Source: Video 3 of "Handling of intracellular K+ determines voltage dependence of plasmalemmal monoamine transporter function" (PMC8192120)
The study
The authors express the human dopamine, norepinephrine or serotonin transporter (DAT, NET, SERT) in HEK293 cells and measure uptake of the fluorescent substrate APP+ and substrate-induced currents, to test how membrane voltage and intracellular ions, especially K+, affect transport.

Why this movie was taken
It is the control for companion movies of cells stably expressing DAT. One untransfected HEK293 cell is filmed by epifluorescence (435 nm excitation, 40x water-immersion objective, single panel) while 30 µM APP+ is washed over it and then removed. The only signal is fluorescence in the APP+ channel, displayed in orange; APP+ is known to be dim in watery solution and much brighter in hydrophobic surroundings. Frames were taken every 250 ms (302 frames, about 75 s) and playback is accelerated: APP+ is on from 2 s to 4 s of video time, 15 s in reality. No clock or scale bar is visible in the frames supplied.

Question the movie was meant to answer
How does fluorescence in the cell and in the surrounding field behave before, during and after APP+ application when no transporter has been introduced?

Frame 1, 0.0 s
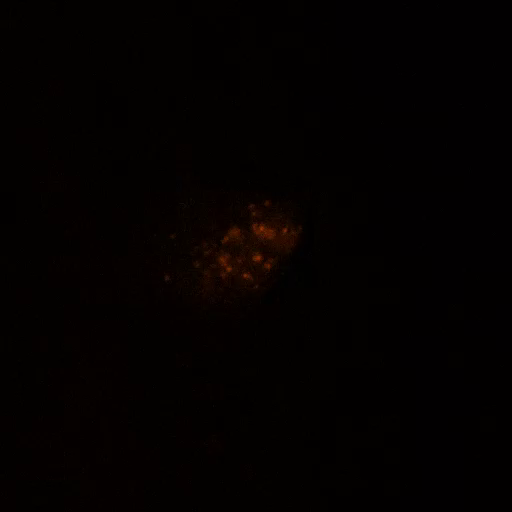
This HEK293 cell has been given no monoamine transporter, so its plasma membrane should be a poor path for APP+, a permanently charged organic cation that crosses bare lipid slowly. In the companion cells, DAT is known to carry such substrates inward by coupling them to the Na+ gradient, and APP+ then brightens as it binds hydrophobic intracellular sites. Here that route is missing. The inside-negative membrane potential still favours cation entry, so the coming 30 µM pulse tests what is left without DAT: dye in the bath, dye adsorbed to the cell surface, and any slow leak or uptake through endogenous carriers.

For now the cell is at its pre-dye baseline. The bath around it is essentially dark, as expected with no APP+ present, while the cell gives a weak, patchy glow of scattered puncta and small clusters over a fainter haze. Since the dye has not been applied, this is most likely autofluorescence, probably from lysosomes or lipofuscin-like granules, with flavins in mitochondria contributing to the haze. Dye retained from an earlier exposure cannot be excluded from one frame. The plasma membrane shows no continuous bright rim. Any uptake will have to appear as a gain above this punctate pattern that outlasts washout.

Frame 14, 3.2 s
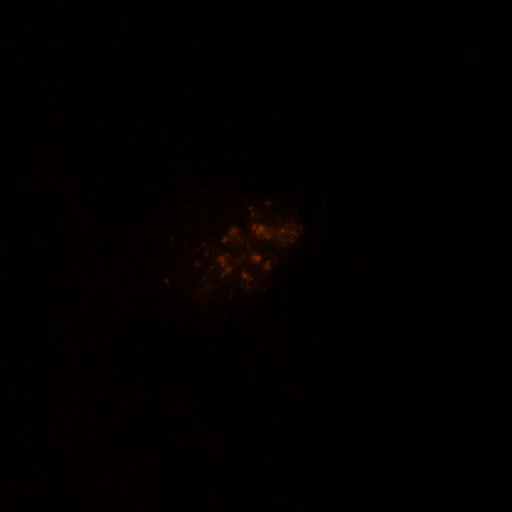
The cell is still at its pre-dye baseline. If these labels are in real time, playback runs about 7.5 times faster than life, so APP+ should arrive only near 15 s; the bath stays as dark as before, which fits.

Most puncta and clusters hold their places over these three seconds, which suggests the granules are mostly tethered or crowded in the cytoplasm, as lysosomes often are between bouts of microtubule transport. The exception is a diffuse patch at the cell's right-hand edge, whose signal has begun to thin on its inner side and gather outward; a shift of organelles or of focus could do this. The granules as a whole lose about a tenth of their signal, steadily and while the bath is unchanged, as autofluorescence bleached by 435 nm light would. Dye retained from an earlier exposure could bleach in the same way, so the source stays open. The plasma membrane still has no bright rim, so there is no sign of APP+ binding or uptake yet.

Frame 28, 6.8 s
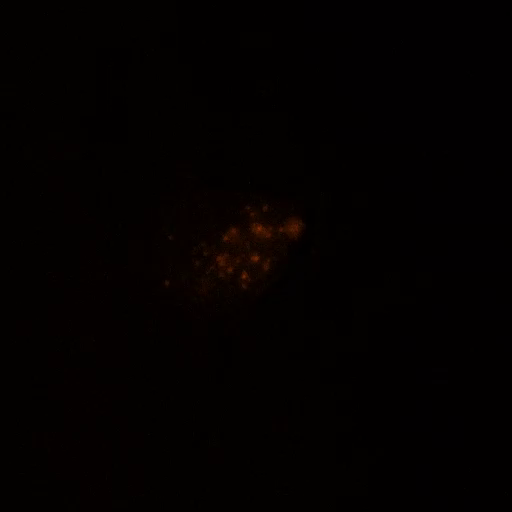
The cell is still at its pre-dye baseline, but its granules are not all stationary. One small granule near the upper margin keeps its place until about 5.5 s, then shifts a short way inward while the pair beside it stays put, so whole-cell drift cannot explain the step. This is probably a brief microtubule- or actin-based movement, or jostling by the surrounding cytoplasm; one short step cannot separate these. It qualifies the earlier picture of tethered granules: most are confined, but some move.

At the cell's right-hand edge, a diffuse patch gradually becomes a compact, rounded cluster. Organelles there may be crowding together or moving into focus. Dye entry is an unlikely cause, because the other clusters do not brighten in step, the membrane gains no rim and the bath stays dark. The fainter haze elsewhere fits slight photobleaching. This is the normal organelle movement against which any APP+ signal must be judged.

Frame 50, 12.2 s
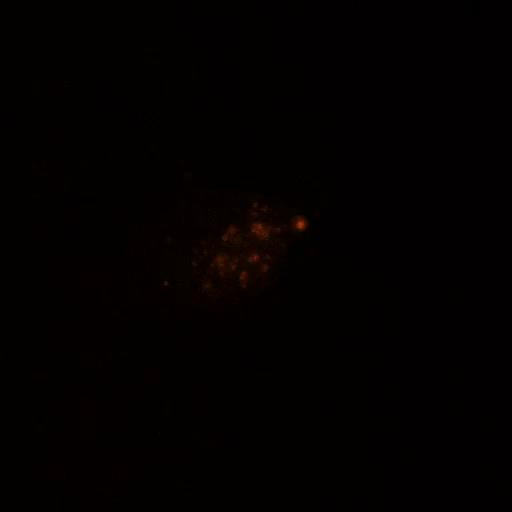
The cell is still at baseline, and its clearest change is confined to one body at the right-hand edge. Its broad glow tightens into a compact bright core while it edges slightly outward, mostly between 6.8 and 10.5 s, and then holds nearly steady. A blur that shrinks as its centre brightens is what a small object moving into the focal plane produces in epifluorescence, so I now favour that over organelles crowding together. It could be a large lysosome-like granule or a piece of material on the cell surface; the signal cannot say which.

The other clusters keep their places and stay similar or grow slightly fainter, consistent with mild bleaching. Slight focal drift could contribute, since objects at different heights would respond differently. APP+ entry is unlikely: the bath remains dark, the plasma membrane has no rim, and no cell-wide gain appears. This bright body should be excluded when judging uptake.

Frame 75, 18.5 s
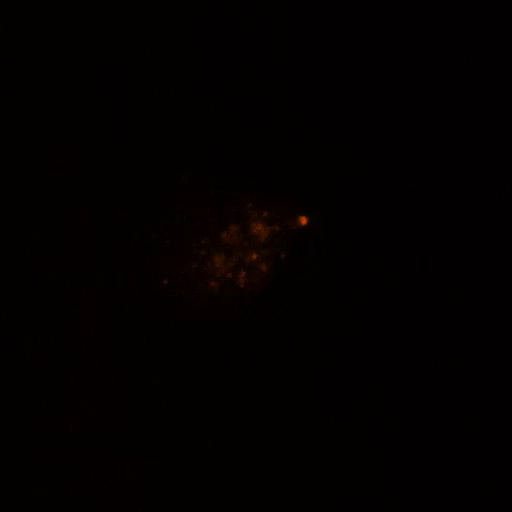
The cell still shows no response to APP+, even though the estimated onset at 15 s has passed. The bath stays dark, no membrane rim appears and the cytoplasm gains no general signal. This does not yet demonstrate lack of uptake: the onset was worked out from rounded playback times and the solution may reach the cell late, or APP+ in water may be too dim to register.

The body at the right-hand edge, which I had described as nearly steady, keeps creeping outward and shrinks into a smaller, sharp spot while the main clusters stay in place. Its slow independent motion fits a granule in a thin peripheral process or loosely attached surface material. A small granule near the upper margin also shifts slightly and fades, while faint puncta at the lower and right margins become more distinct. Such mixed, local changes point to organelle movement and focus differences; the clusters' general slight fading again suggests bleaching.

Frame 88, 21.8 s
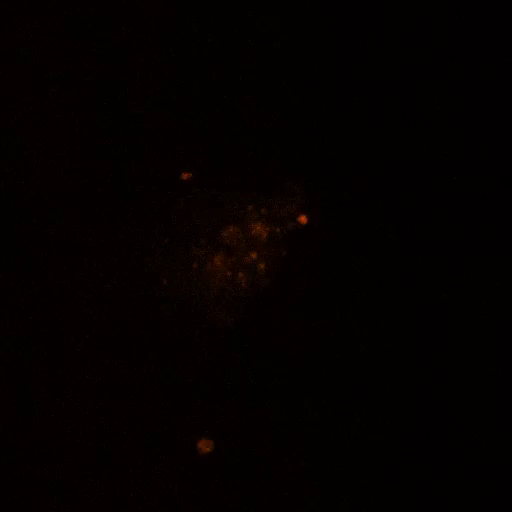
APP+ has begun to arrive at about 20 s, some 5 s later than estimated, so the lack of response at 18.5 s was no test of uptake. The bath itself brightens slightly across the whole field within about a second, as dim aqueous dye should. Two bodies well away from the granule-bearing cell light up where almost nothing was visible before: the one beyond its upper margin gains most of its signal within about half a second, while the larger one far below starts at nearly the same time but fills more slowly. Both brighten in place, which fits dye binding to attached material better than particles carried past in the flow. They are probably debris or damaged cell fragments whose exposed lipid or protein gives APP+ a hydrophobic setting, although the signal cannot identify them.

The cell responds too, first at its edges. A thin extension beside the right-edge body brightens several-fold, and a second one at the lower tip follows. Surface adsorption is the simplest reading, since thin extensions hold much membrane and little cytoplasm. The haze over the cell body has only started to rise, the granules keep their pattern and no continuous membrane rim appears, so entry into the cell body cannot yet be judged.

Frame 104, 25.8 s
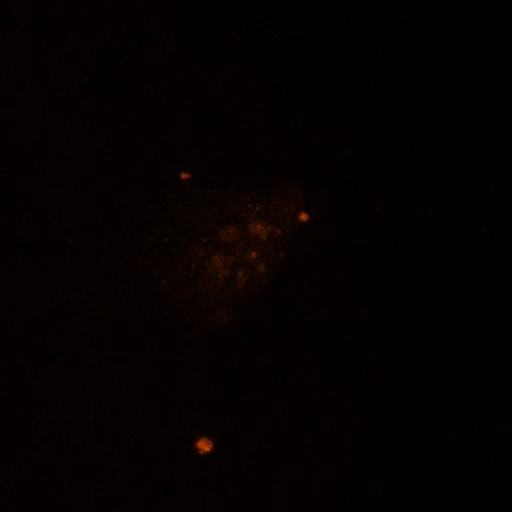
APP+ now loads three kinds of site at different rates. The bath has nearly reached its plateau, a low glow that extends beyond the cell. The small body beyond the upper margin gains only a little more, but the rounded body far below roughly doubles and, although slowing, is still climbing, as expected if dye must diffuse into a thicker mass. A leaky cell fragment is plausible, since it would need no transporter to admit dye.

The intact cell is gaining signal as well. Its haze rises steadily above the bath, fills a cell-shaped area that drops off sharply along the lower-right margin, and is brightest in the thin extensions at the upper right and lower tip. It is therefore cell-associated and not just bath dye: APP+ adsorbed to membrane, or a slow leak or endogenous uptake, which location alone cannot separate. The granules have stopped fading and rise slightly while keeping their pattern, as an added diffuse signal lying over them would produce. No bright rim appears. Without DAT the cell still gains signal, but only weakly.

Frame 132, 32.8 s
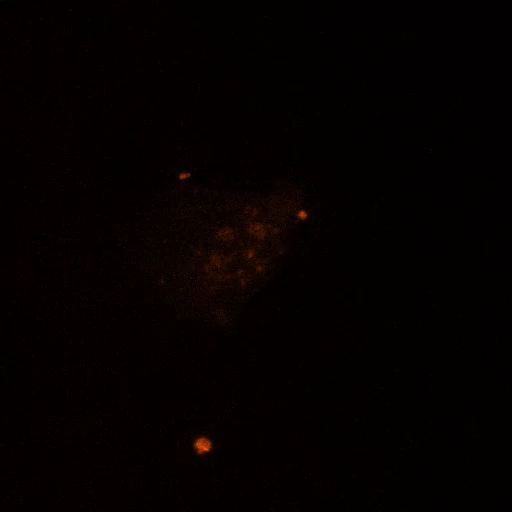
About 12 s after APP+ arrived, the intact cell is still slowly gaining dye. The bath and the small body are at plateau and the large body is close to it, yet the cell's haze keeps rising and is now a little more than twice its pre-dye level, spread over the whole cell body with further brightening in the extensions at the upper right and lower tip. A rise that continues while the bath is constant is not aqueous dye. It fits slow entry, by leak down the membrane potential or through endogenous cation carriers, followed by binding inside; slow surface adsorption could add to it. In cells expressing SERT, about 5% of APP+ accumulation survives full transporter block and is counted as nonspecific uptake [PMC9503009], so a small background is expected.

The granules are lifted slightly with the haze without becoming new bright targets, and no membrane rim forms. The gain is modest: it remains dimmer than the cell's own granules, as expected without a high-capacity route. The granules and separate bodies shift slightly the same way, suggesting field drift rather than organelle transport.

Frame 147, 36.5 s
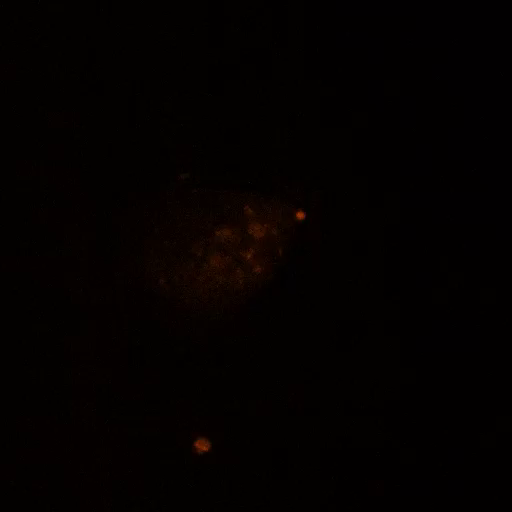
APP+ is being washed out, and dye is leaving accessible sites first. The bath returns to near its pre-dye level within about a second of 34.5 s, giving a pulse of close to 15 s. The body beyond the cell's upper margin stays bright through 34.5 s, loses most of its signal by 35.2 s and is barely visible by 36.5 s. The body far below has lost only about half of its signal. The sharp on-and-off sequence makes focus drift unlikely as its main cause. The small body probably holds APP+ loosely or is thin, while dye must diffuse out of the larger one.

The intact cell separates into two pools. Its thin extensions dim almost as quickly as the small body, the upper-right one losing about 70% of its gain by 36.5 s, so their dye was probably adsorbed at the surface or in contact with the bath. The haze over the cell body has instead lost only a small part of its gain, although the bath is already clear. That remainder is neither bath dye nor loosely adsorbed dye; slow release from inside the cell is the likeliest reading, with tighter membrane binding possible. The granule clusters and the right-edge body largely persist, as they did before dye.

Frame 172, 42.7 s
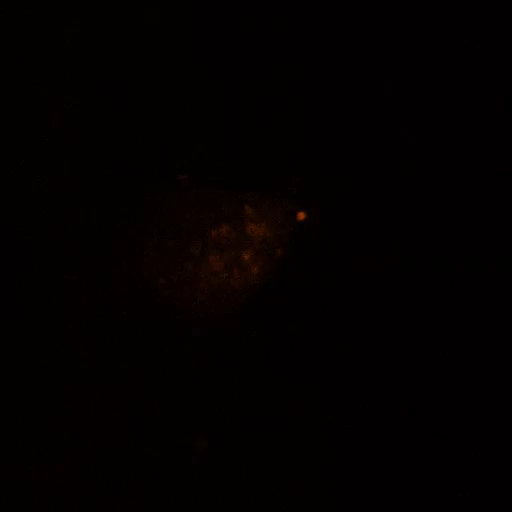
The material outside the cell gives up nearly all its APP+, showing that most of its dye was reversibly bound. The body far below dims steadily from 36.5 s, is faint by 39.5 s and almost gone by 41.8 s, several seconds behind the small body above the cell, which keeps only a weak trace. The larger body also filled more slowly than the small one during the pulse, with a half-time near 2 s in both directions, so slower exchange with a thicker body explains the lag better than deep, strongly retaining sites or a late solution change.

The intact cell releases its dye more slowly still. The haze over the cell body declines through this interval but at 42.7 s keeps roughly 60% of its gain, about 8 s after the bath cleared. A pool that empties this slowly is probably inside the cell, bound in the cytoplasm or organelles, and leaking back out; tight membrane binding is less likely but possible. The granule clusters hold much of their pre-dye pattern, though many soften, while resuming their fading, and the right-edge body stays bright and sharp, so a change of illumination or focus does not explain the haze. That body is probably autofluorescent. Without DAT the cell therefore retains a small but visible amount of APP+.

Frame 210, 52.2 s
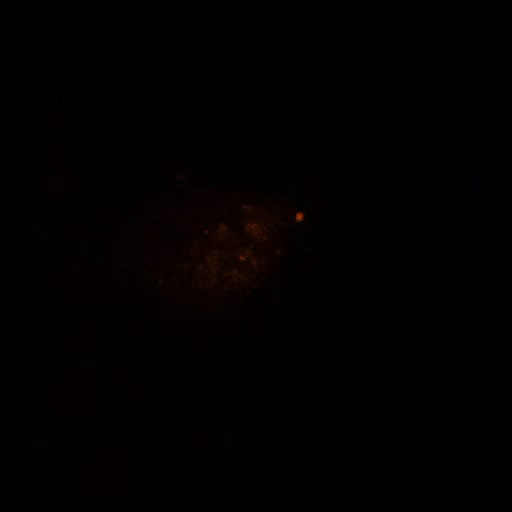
With APP+ gone from the bath, the intact cell slowly loses what it had gained while its organelles move. The clearest single event is one small granule that leaves the side of the upper-left cluster between about 44 and 47.5 s, moves a short way deeper into the darker cytoplasm, then nearly stops. Its displacement is several times larger than the slight shift of its neighbours and the right-edge body, so drift cannot explain it. A short run followed by a pause suggests brief motor-driven transport of a lysosome-like vesicle, though confined jostling remains possible.

The upper clusters persist but lose brightness, as gradual bleaching would produce, and the right-edge body stays bright. The body far below loses its last trace, completing its dye release. The haze over the cell body fades more gradually than in the first seconds of washout and at 52.2 s still stands well above its pre-dye level, with nearly half of its gain left. Some of that loss is probably bleaching and some efflux. About 17 s after washout began, the cell thus holds a weak residue of APP+ without a membrane rim, which fits slow entry and slow exit in the absence of DAT.

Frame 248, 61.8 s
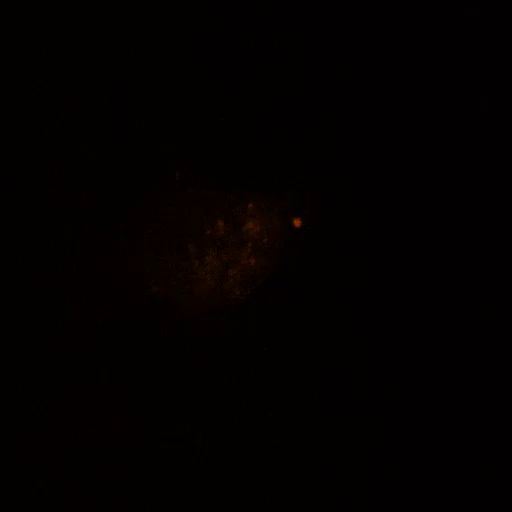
The intact cell shows no late rise in APP+ signal, and its main activity is granule traffic converging on the cell centre. One small granule, at the lower side of the upper right cluster at 52 s, crosses the gap to the central granules and reaches them by about 55 s. It lines up with two granules already there, so that by 55.5 s the group looks like one elongated signal. A second granule, near the right-hand margin at 52.5 s, travels inward until about 56 s, then turns toward the upper right cluster, slows and pauses from about 59 s. Both move while their neighbours stay put, and these runs with turns and pauses fit motor-driven transport of lysosome-like vesicles along microtubules. Just below the central group, another granule brightens near 57–58.5 s and fades, which fits movement in depth better than dye uptake because its neighbours do not follow.

The right-edge body, steady until about 57 s, then moves down along the cell's side and slightly inward, independently of the upper clusters, as a process-borne granule or loosely attached surface material would. Some 27 s after washout began, the diffuse haze declines only slowly and remains above its pre-dye level, so a small residue of APP+ probably persists; there is no membrane rim or delayed filling.

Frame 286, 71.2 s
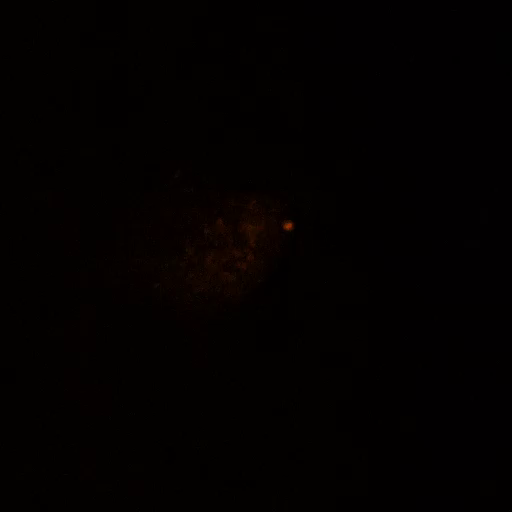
The intact cell's most active feature is again the right-edge body. It barely moves until about 65 s, then travels steadily inward, fastest after about 66.5 s, while the upper clusters hold their places. It had crept outward before the dye arrived, so it has now partly reversed. A granule drawn back by retrograde actin flow or motors in a thin process, or surface material on a flexible tether, could do this; the process itself is not visible. It fades less than the other granules, so it is probably different in content or much denser.

The granules below the upper right cluster now form a beaded line between it and the central group, already recognisable at 63–65 s. From about 66 s the cluster loses its compact core and signal spreads down this line, making a nearly continuous strand by 69.5–71.2 s. Organelles moving along a shared microtubule track could produce this, and a focus change could contribute. No membrane rim or new filling appears. The haze over the cell body is still faintly above its pre-dye level some 36 s after washout began, but the cell's overall signal has fallen back to about where it stood before dye, so how much APP+ is left depends on how far the autofluorescence has bleached.

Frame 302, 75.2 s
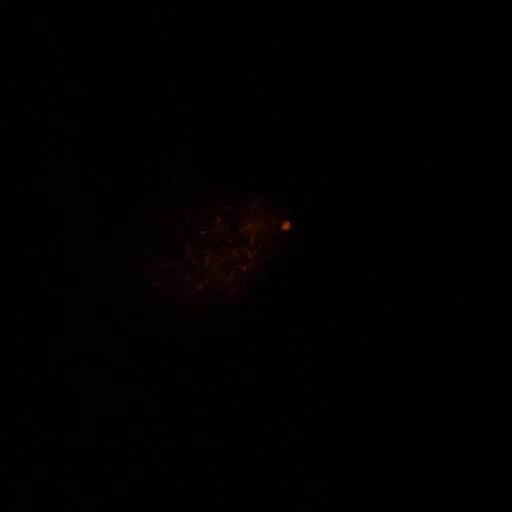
The untransfected cell ends the recording with weak, patchy signal, no membrane rim and a dark bath, about 40 s after washout began. Its right-edge body still creeps inward, but much more slowly than in the preceding seconds, so whatever was drawing it back has nearly stopped or its tether has reached a limit. The dim strand below the upper right cluster persists, with one small central granule at its lower end; their flickering outlines are too close to noise to show transport.

Across the whole pulse, the brightest dye signal came from material outside the cell, which filled and then cleared, showing that APP+ was present and mostly reversibly bound. The cell itself gained a faint haze that kept rising while dye was supplied. Its thin extensions cleared quickly, as adsorbed dye would, but the cell body emptied slowly and its haze ends still somewhat above the pre-dye level even though the granules have faded. This fits slow, low-capacity entry and weak retention without DAT. The late residue is less secure than the gain during the pulse, because organelle movement could also have spread autofluorescence; attributing strong accumulation to DAT rests on the companion cells.

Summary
Without DAT, the HEK293 cell has no high-capacity route for APP+, a permanently charged cation, even though its inside-negative membrane potential should favour entry. From 0 to about 20 s it showed only pre-dye signal, probably autofluorescence from lysosome-like granules, which faded steadily. APP+ arrived near 20 s: the bath rose slightly across the field, two bodies outside the granule-bearing cell lit up, and thin extensions of the cell brightened. A haze over the cell body then climbed throughout the pulse, while the bath was flat, to a little more than twice its pre-dye level by 32.8 s. Washout began near 34.5 s. The bath cleared within about 1 s, the small body lost most of its signal within about 1 s and the large one by about 42 s, and the cell's extensions dimmed fast. The cell body emptied slowly, keeping roughly 60% of its haze gain at 42.7 s and nearly half at 52.2 s. This fits fast, reversible surface binding plus slow, low-capacity entry. From 42 to 75 s no delayed filling appeared; granules moved toward the cell centre, and the bright right-edge body, present before dye, travelled inward.

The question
Mostly answered. Before APP+ (0.0 and 12.2 s), the cell had weak punctate signal and the bath was dark. During APP+ (32.8 s), the bath rose to a low plateau, separate bodies became bright and the cell gained a faint haze, still dimmer than its own granules. After washout (52.2 and 75.2 s), the bath was dark again and the bodies had cleared almost completely, while the cell kept a slowly declining residue. In the companion movies, cells with DAT brighten tens of times over their starting level in the same pulse and keep roughly half or more of that signal, although display scaling may differ between movies. The control therefore shows no DAT-like accumulation, but not zero gain. In other work, about 5% of APP+ accumulation in SERT-expressing cells resists transporter block [PMC9503009]. Only one cell is shown, and fading autofluorescence makes the size of the late residue uncertain.

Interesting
1. The two outside bodies began to brighten almost together, but the small one exchanged dye in about half a second and the large one with a half-time near 2 s, both filling and clearing. They may be debris or leaky cell fragments of different thickness or binding capacity. The kinetics are clear, their identity is not. Test with a membrane-impermeant DNA dye and a lipid stain, and repeat pulses at several APP+ concentrations.

2. The cell's signal has a fast part, in thin extensions that clear with the bath, and a slow part, over the cell body, that rises throughout the pulse and outlasts it. The fast part is probably surface adsorption; the slow part may be leak or entry through endogenous organic cation carriers, with binding inside. I am confident of the two rates, less so of their sites. Test with confocal sections, a membrane marker, carrier inhibitors and depolarisation with high K+.

3. The right-edge body crept outward before dye, then moved inward, fastest after about 66.5 s, while the upper clusters largely stayed in place. It could be a granule in a thin process or tethered surface material. I am confident of its independent motion, not of its cause. Test with membrane and lysosome markers, then actin or microtubule inhibitors.

